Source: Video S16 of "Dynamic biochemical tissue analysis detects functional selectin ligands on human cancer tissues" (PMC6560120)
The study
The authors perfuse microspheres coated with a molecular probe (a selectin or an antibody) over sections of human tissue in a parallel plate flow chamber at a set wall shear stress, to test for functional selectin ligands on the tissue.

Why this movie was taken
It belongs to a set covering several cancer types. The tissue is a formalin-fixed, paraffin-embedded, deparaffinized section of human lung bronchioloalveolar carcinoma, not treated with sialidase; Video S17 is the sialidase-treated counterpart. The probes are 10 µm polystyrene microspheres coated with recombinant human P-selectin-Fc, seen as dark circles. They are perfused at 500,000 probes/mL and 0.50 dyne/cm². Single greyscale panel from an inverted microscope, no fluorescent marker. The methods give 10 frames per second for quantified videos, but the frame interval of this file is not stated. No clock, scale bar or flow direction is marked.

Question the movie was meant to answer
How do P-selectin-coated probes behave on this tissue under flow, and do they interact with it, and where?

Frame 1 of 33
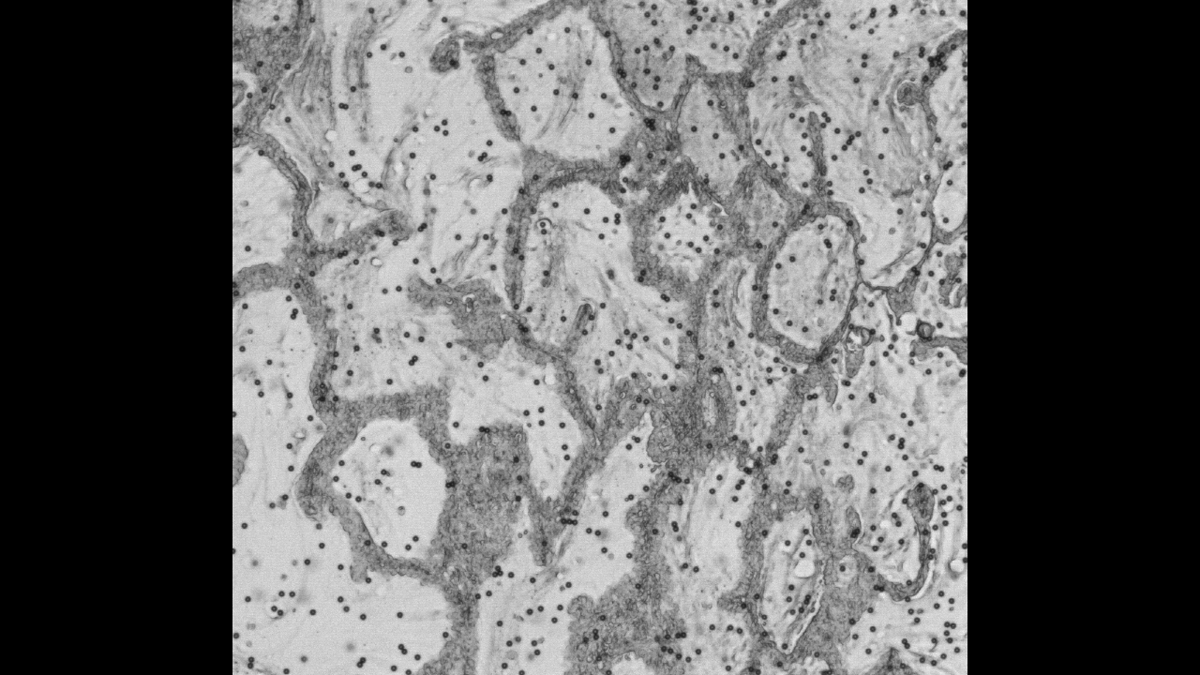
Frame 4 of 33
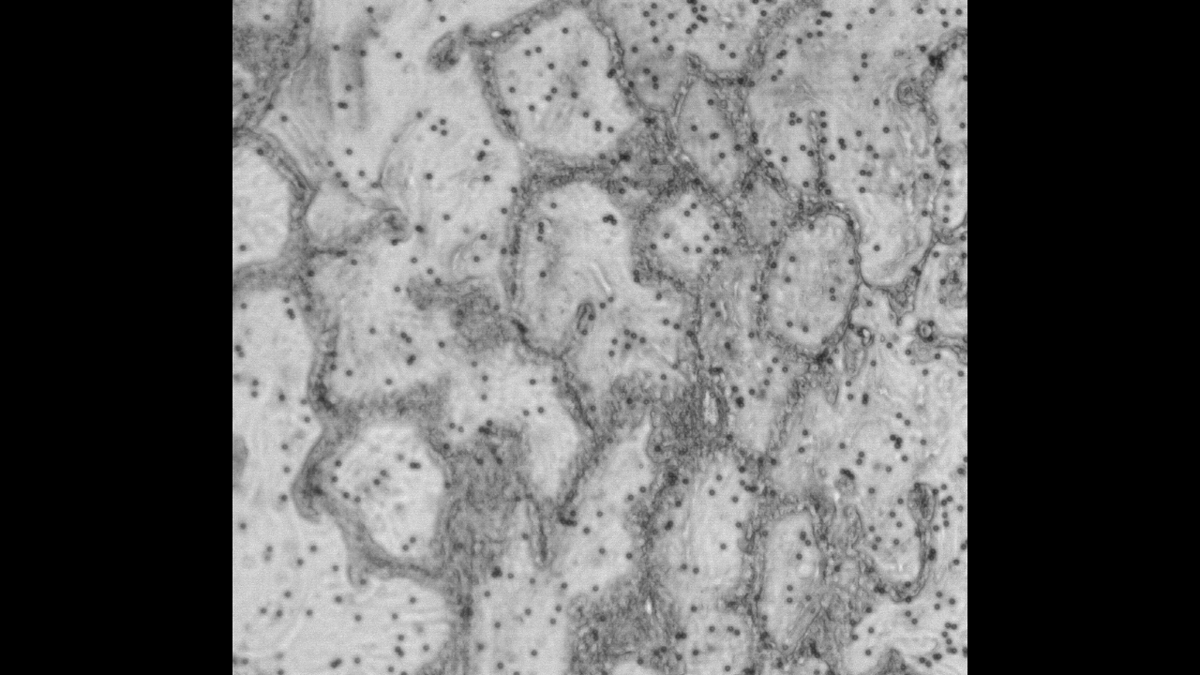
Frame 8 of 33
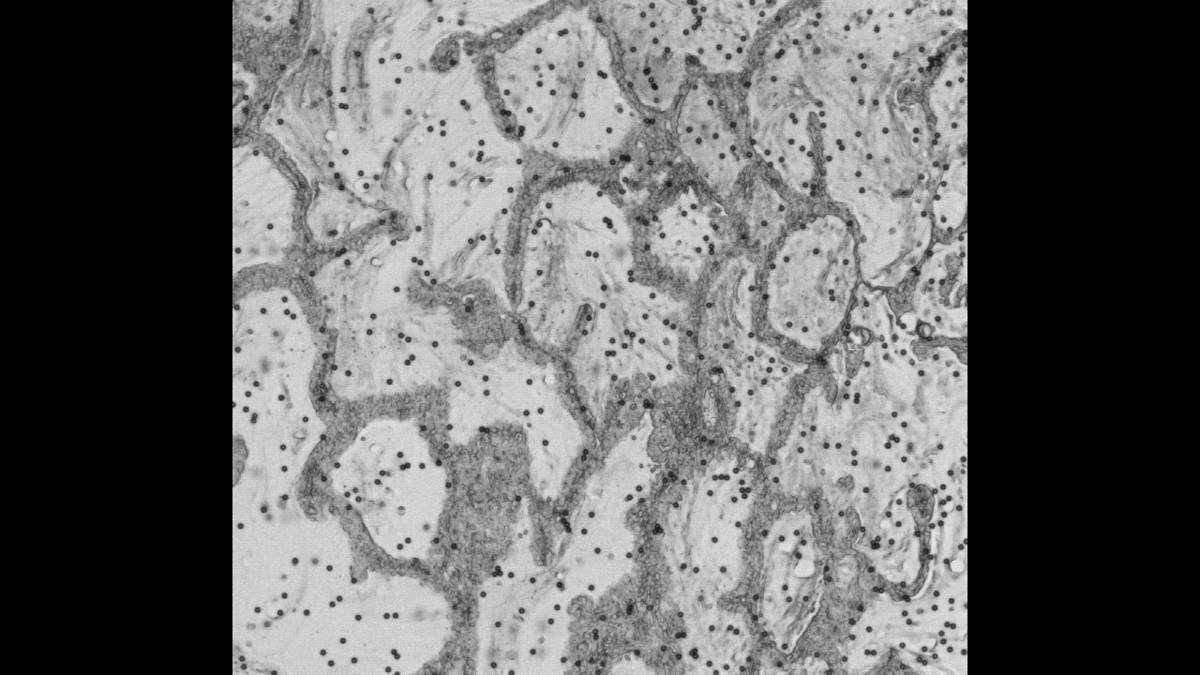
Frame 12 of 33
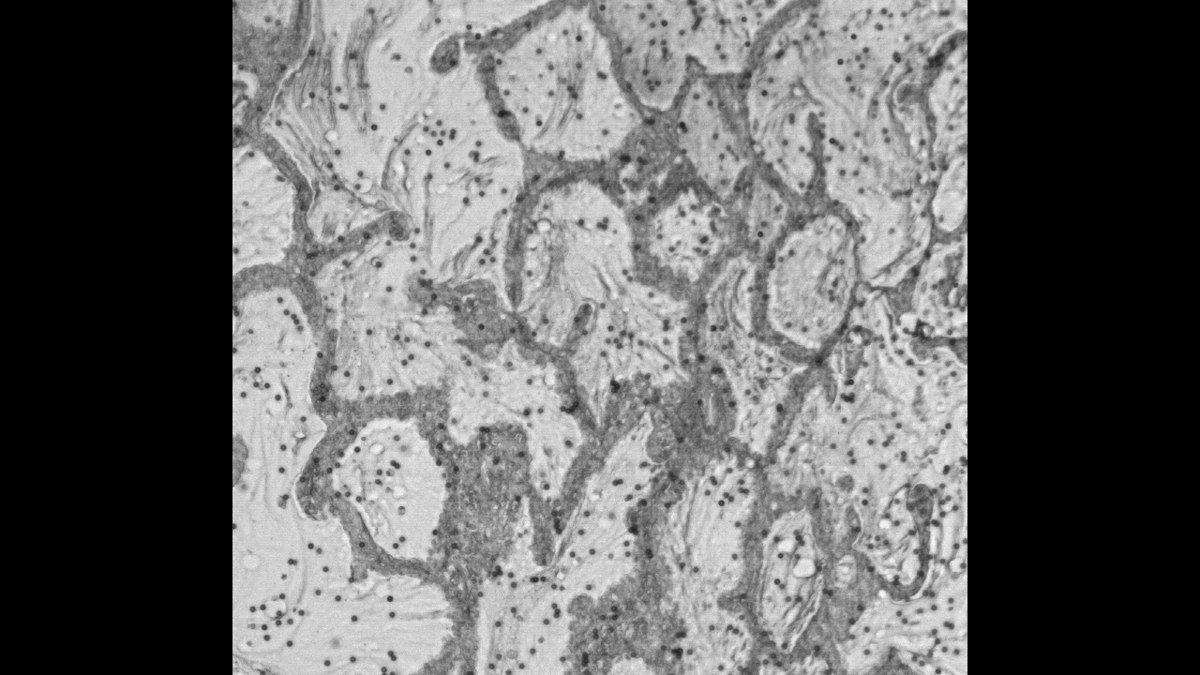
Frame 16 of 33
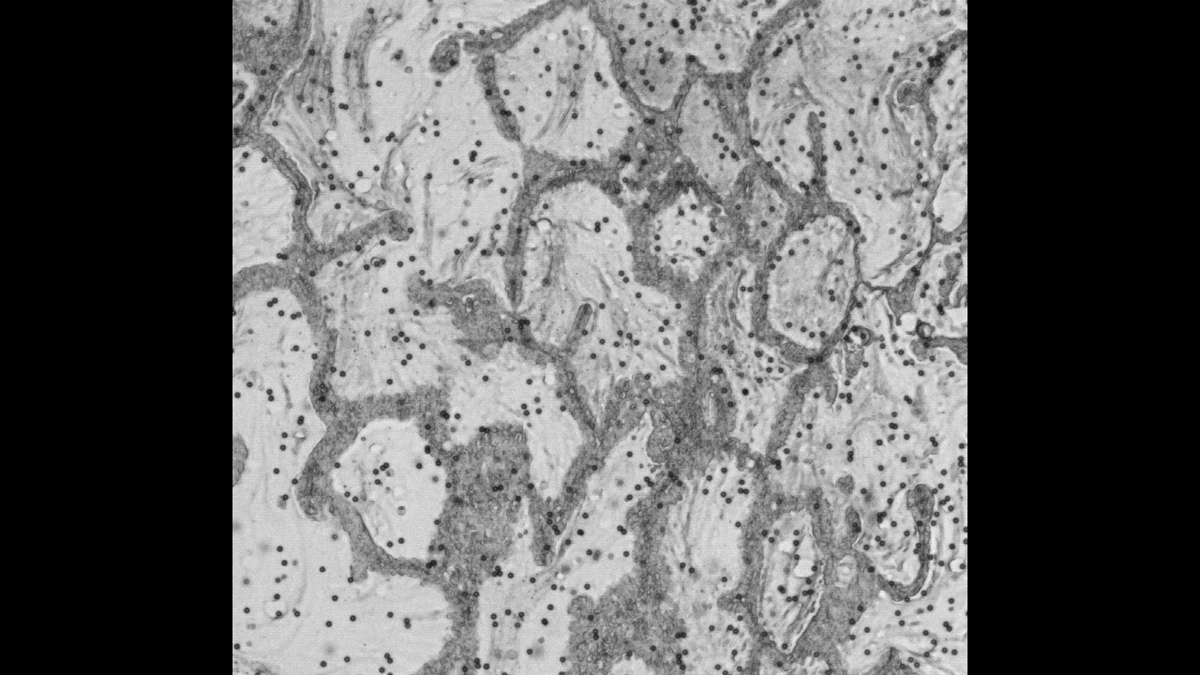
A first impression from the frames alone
Most slow P-selectin probes creep rather than arrest, and creeping nearly vanishes in the sialidase-treated counterpart. Seen: slow probes advance a small fraction of a diameter per frame, all in the direction of the fast stream. My earlier tracking counted 277 creepers and 88 held among 367 probes. In Video S17 (from the summary, not these frames) only 3 of 107 slow probes creep and 104 hold. Known: P-selectin bonds to sialylated, fucosylated glycans turn over quickly and support rolling. Inference: the creeping state is the sialic acid-dependent signature, while much full arrest is nonspecific. A simple count of stopped probes would therefore misjudge ligand activity, and creep speed would be the better readout.

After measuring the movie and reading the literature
Sialidase removes rolling beads; stuck beads partly remain
On untreated sections of two lung tumours many slow P-selectin-coated beads roll downstream in small irregular steps, and on the sialidase-treated sections almost none do, while the number of motionless beads is about the same in one tumour and roughly three times lower in the other.

First, what could not be tested: neither lung tumour has an EDTA, control-IgG or blocking-antibody movie. Why beads hold still here is therefore open, and each condition is one section.

P-selectin bonds with sialylated, fucosylated glycans form and break quickly, so a captured bead should move downstream in small jerks (established knowledge). The slow beads do this. In the last ten sharp frames 210 of 328 move downstream, 6 upstream and 96 are still. On the sialidase-treated section 2 of 101 creep and 94 are still. With clean bead images only, it is 182 creep and 71 held against 1 and 73. Two time windows, drift correction and three thresholds give 146-186 creepers against 1-2. The same code found 59 of 60 artificial creepers added to the treated movie. Free beads are slower there (13 against 20 pixels per frame), so flow or timing was not exactly matched, but scaled creepers would still be seen.

The motion fits the authors' definition of rolling: about 4% of free speed, with pauses. It also vanishes in the papillary pair, 145 of 432 to 0 of 62 (at most 3 in other windows). On colon it stops with EDTA and is absent with control IgG. Sialic acid-dependent rolling is thus well supported in two tumours; the ligand itself is untested.

The claim that much arrest is nonspecific is weaker. The held count is unchanged in this tumour but falls from 239 to 57 in the papillary pair, and EDTA removes many held beads on colon. In the untreated movie 13 of 78 held beads start moving and 27 of 172 creepers stop, so a still bead may be a paused roller. Lastingly held beads are 34 of 51 in the untreated movie and 57 of 64 in the treated one, so equal counts hide different populations. The authors' bars for this tumour show adhesion after sialidase above near-zero EDTA and IgG controls, which argues against purely nonspecific holding. Leftover beads on a re-used section remain possible.

Slow beads on the darkest tissue barely change in number (53 to 47), while those on lighter areas drop from 218 to 26. The papillary pair does not repeat this (79 to 28 on the darkest), so two ligand classes are only a possibility.

The paper pools all states and reports the fall in total adhesion. The same group's L-selectin paper already uses rolling velocity as a tissue readout. What remains new is the split by state, a modest caution for pooled counts.

Deciding test: EDTA and Fc-only probes on this tumour from a bead-free start, with separate rates for new rolling and new arrest.

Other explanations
1. Unbound beads sliding in slow fluid near rough tissue. For: no hIgG or EDTA movie of this tumour. Against: S17 has similar architecture and free beads but 2 of 101 creep; colon controls show none. About 5%.
2. Drift, focus or tracking error. Against: held beads sit still beside creepers, drift-corrected and multi-threshold counts agree, 59 of 60 injected creepers recovered. About 1%.
3. Different flow, frame interval or bead supply. For: fast mode 20 vs 13 px/frame in S16/S17, so the pair is not exactly matched. Against: the scaled creep of about 0.5 px/frame is detectable; in S14/S15 the fast modes are closer (roughly 16-20 in both) and creep is also lost. Could change counts, about 5% for the loss itself.
4. Held beads in S17 were left from earlier runs or longer loading. For: they persist (57 of 64); sections can be re-used; two stuck beads share coordinates in the S5 and S6 movies. The plotted 125 per 2.5 mm2 would be about 38 in this field (inference) against 69-94 counted. Against: the matching had low recall and loading history is unknown. About 45% as a contributor.
5. Sialidase-resistant P-selectin ligands or incomplete digestion. For: double asterisk in Fig. 6; number of slow beads on the darkest tercile hardly changes (53 vs 47). Against: incomplete digestion should leave rollers; in papillary carcinoma dark-tercile beads fall (79 to 28). About 35% as a contributor.

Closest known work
PMC5345883 (opened in passages), the nearest other paper: same assay with L-selectin microspheres on colon cancer; rolling velocity is measured and mapped as a tissue readout, sialidase and EDTA abolish interactions. So creep speed as a readout is not new. Differs: L-selectin, colon, and no rolling/held split after sialidase in the passages read.
PMC6560120 (source, opened): total adhesion falls with sialidase; rolling shown on colon.
PMC5663538 (not opened): rolling persistence of cells on P-selectin; no tissue.
PMC4694797 (not opened): MUC16/podocalyxin kinetics with E- and L-selectin.
Left as new: separate rolling and held counts for P-selectin probes with and without sialidase in two lung tumours.

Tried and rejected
Fixed-threshold held counts include tissue granules and debris, so bead-like counts were added. The displacement histogram was kept only for the fast mode because crowding gives false matches. Template matching of stuck ring-shaped beads in S5/S6 had low recall (17, 11 and 2 hits) and is weak evidence only. The claim that held counts are equal was narrowed: it fails in S14/S15, and lastingly held beads are fewer in S16 than S17 (34 vs 57). Dark-tissue counts depend on threshold (S16 dark held 31/28/18 at 0.12/0.14/0.17). Searches found no sialidase split of rolling and held probes on tissue; that cannot prove absence.

